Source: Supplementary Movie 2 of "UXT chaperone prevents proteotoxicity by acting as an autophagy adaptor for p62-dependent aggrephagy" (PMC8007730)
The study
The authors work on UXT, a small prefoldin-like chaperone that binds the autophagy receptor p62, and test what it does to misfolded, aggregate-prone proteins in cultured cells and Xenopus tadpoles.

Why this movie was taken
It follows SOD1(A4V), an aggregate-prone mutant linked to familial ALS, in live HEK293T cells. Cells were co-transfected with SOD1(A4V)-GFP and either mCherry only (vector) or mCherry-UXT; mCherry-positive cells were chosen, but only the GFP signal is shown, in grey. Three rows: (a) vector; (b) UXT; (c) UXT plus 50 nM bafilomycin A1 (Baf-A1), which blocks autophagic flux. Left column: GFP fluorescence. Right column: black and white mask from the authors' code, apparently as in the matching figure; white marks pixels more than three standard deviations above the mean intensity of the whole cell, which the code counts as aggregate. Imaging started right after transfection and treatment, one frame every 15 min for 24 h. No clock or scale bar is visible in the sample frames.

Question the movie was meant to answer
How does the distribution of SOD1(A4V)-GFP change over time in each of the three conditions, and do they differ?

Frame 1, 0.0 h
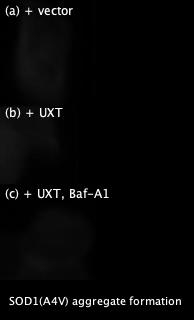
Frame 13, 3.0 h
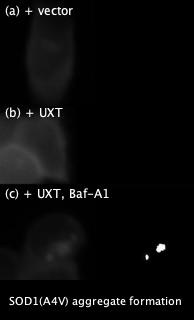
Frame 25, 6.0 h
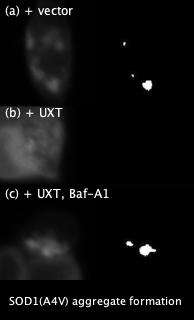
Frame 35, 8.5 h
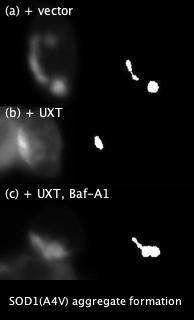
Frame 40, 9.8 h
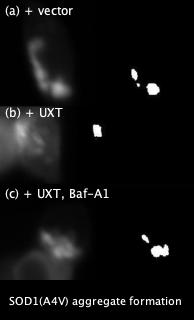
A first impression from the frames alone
All three cells become granular in the same half hour, despite very different SOD1(A4V)-GFP levels and treatments. Seen: between about 4.8 and 5.2 h the vector cell goes from one soft spot to several sharper foci, the UXT-only cell goes from smooth to mottled, and the Baf-A1 cell's hazy cluster sharpens and brightens. The notes describe each change separately and explain the vector onset by nucleation once misfolded protein outpaces clearance. Known: concentration-driven nucleation should start at different times in cells whose diffuse levels differ several-fold. Inference: the trigger may depend on time rather than concentration, such as a shared response to transfection, light or medium, or the time needed for GFP and SOD1 to mature. Alternatively, the microscope was refocused. Refocusing would make part of the apparent onset an artefact and weaken any timing comparison between conditions.

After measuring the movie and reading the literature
Three cells do not start clumping together
Only one of three filmed cells clearly starts to form protein clumps at about 5 hours; a second turns faintly mottled from about then but measurably only at 6 to 7 hours, and the third was already clumped by 3 hours, so the film gives no good evidence of a shared switch.

The first reader saw three cells turn granular together at about 5 h and suggested a common clock or a refocused microscope. What cannot be tested comes first: with one cell per condition, unknown display scaling and no acquisition log, this movie cannot relate onset to SOD1 level or exclude a weak shared influence.

One of three cells clearly changes in the window. Between frames 20 and 23 the vector cell's nearly smooth cytoplasm breaks into several foci. Granularity doubles, passing threshold at frames 20-21 on every setting tried, and the authors' mask lights at frame 22. The UXT cell looks mottled from frames 22-25, but passes the same threshold only at frames 25-28, 6.0-6.75 h, and the mask at 7 h; its fitted onset spans 3.7-6.1 h. The bafilomycin cell has puncta by 2.0-2.5 h and dense clusters by 3 h. Its mask grows from 89 to 177 pixels at frames 21-23 and then fluctuates, which is not an onset.

Focus does not explain the vector cell. Its edge was already sharp and then broadened slightly, and enough blur to hide the foci would have widened it from 3.6 to 5.7 pixels. Focus is not excluded elsewhere. Edge widths in the vector and UXT rows drift together (rho about 0.75), sharpening near 3 h and softening near 6 h, though frame-to-frame changes do not significantly correlate. In the UXT row the blur test has little power, and in the bafilomycin row a one-pixel blur reproduces the frame 22-23 difference. So the apparent three-way synchrony may combine one real onset, one gradual onset and a slight focus change; that combination is my inference.

If the vector and UXT cells did begin within half an hour of each other, chance would still give some such pair among three cells in 23-49% of draws, depending on the assumed spread. The paper's means for 10, 11 and 17 cells rise gradually, the UXT group from about 7-8 h, with no common step at 5 h. Fluorescent clusters at 3 h in one cell also rule out maturation as a 5 h limit there.

The authors already describe small clusters that coalesce; cell-specific thresholds have been proposed for this mutant and threshold-triggered inclusions shown for huntingtin in yeast. Nothing biologically new remains. The useful residue is a caution: onset times from these three cells should not be compared between conditions.

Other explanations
1. Refocusing at about 5 h. As the cause of a's foci: about 5%. As a contributor to b's mottling or c's sharpening: about 30%.
Against, row a: edge width 3.21, 3.11, 3.18, 3.53, 3.58 px at f19-23, already sharp, then slightly broader, the wrong sign for refocusing. Blurring f23 (sigma 4) back to f19 granularity widens the edge to 5.7 px, so the test could have detected it.
For it, or leaving it open: a and b edge widths correlate in level (rho 0.75, f3-36; 0.73, f9-31), both sharpening at f11-13 and both broadening at f25-26; frame-to-frame changes do not significantly correlate (rho 0.30, p 0.09; 0.18, p 0.42). So slow shared focus drift is possible, but its sharpening came at about 3 h, not 5 h. In b the blur test lacks power: sigma 2 removes f24's texture yet widens the edge only from 5.25 to 5.70 px. In c, sigma 1 applied to f23 gives f22's granularity (0.081 against 0.080), and c's edge sharpens into f23 (log change -0.34), so mild refocusing could explain c's change. It could also explain part of the c f12-13 step (sigma 1 on f13 gives 0.058 against 0.056 at f12), but not the puncta at f9-11 or the clusters sustained through f19.
2. Shared time-dependent trigger (transfection, light, medium): about 7%. For: a and b by eye. Against: b by threshold and mask; c 2-3 h early, although Baf-A1 is a confound. Maturation of GFP cannot set a 5 h minimum, since c has fluorescent clusters by 3 h.
3. Codec or display artefact: about 5%. Blocks are visible in dim early frames; a's foci grow for hours.
4. Stage or acquisition jump: shift correlations at most 0.36; no evidence.

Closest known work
Nearest: PMC8007730, the source (opened): same cells, small clusters that coalesce, and group curves with different start times. Left as new: only per-cell timings for three cells, which establish no new biology.
PMC8597841 (opened): SOD1(A4V) in NSC-34 cells; proposes that misfolded SOD1 reaching a threshold triggers proteostasis collapse and that the level 'may be cell-specific'. Same protein and compatible with asynchronous onset; imaging began 24 h after transfection, and no UXT.
PMC8368079 (opened): huntingtin inclusions in yeast form above a threshold concentration, in 82% of the cells above it. Differs in protein and organism.
PMC6322900 (opened): live polyQ, 15 min frames, small clusters then a perinuclear aggresome. Different protein.
PMC3485248 (opened): A4V SOD1-YFP inclusions in CHO cells at 24 and 48 h; no onset kinetics in the passages read.
PMC6484782 (search abstract only): alpha-synuclein inclusions in yeast are strictly concentration dependent.

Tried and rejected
First granularity measure: its absolute-threshold mask mixed b's neighbour with the target and put b's rise at f28; replaced by an edge-tracked relative measure, which under a 3 SD rule still gives f25-28. First statement that edge changes do not correlate between rows was incomplete: levels in a and b do correlate, although slow trends make those p values too optimistic and dim early edges may contribute. The blur control was run on all three rows: informative in a, weak in b, and permitting a mild focus effect in c. The coincidence calculation depends on the assumed spread; four were tried. c's neighbour edge is unusable before f12. Phase-correlation shifts found no shared event. Movie 1(b) is irrelevant. Literature searches found nothing on synchronous onset after transfection, which proves little.

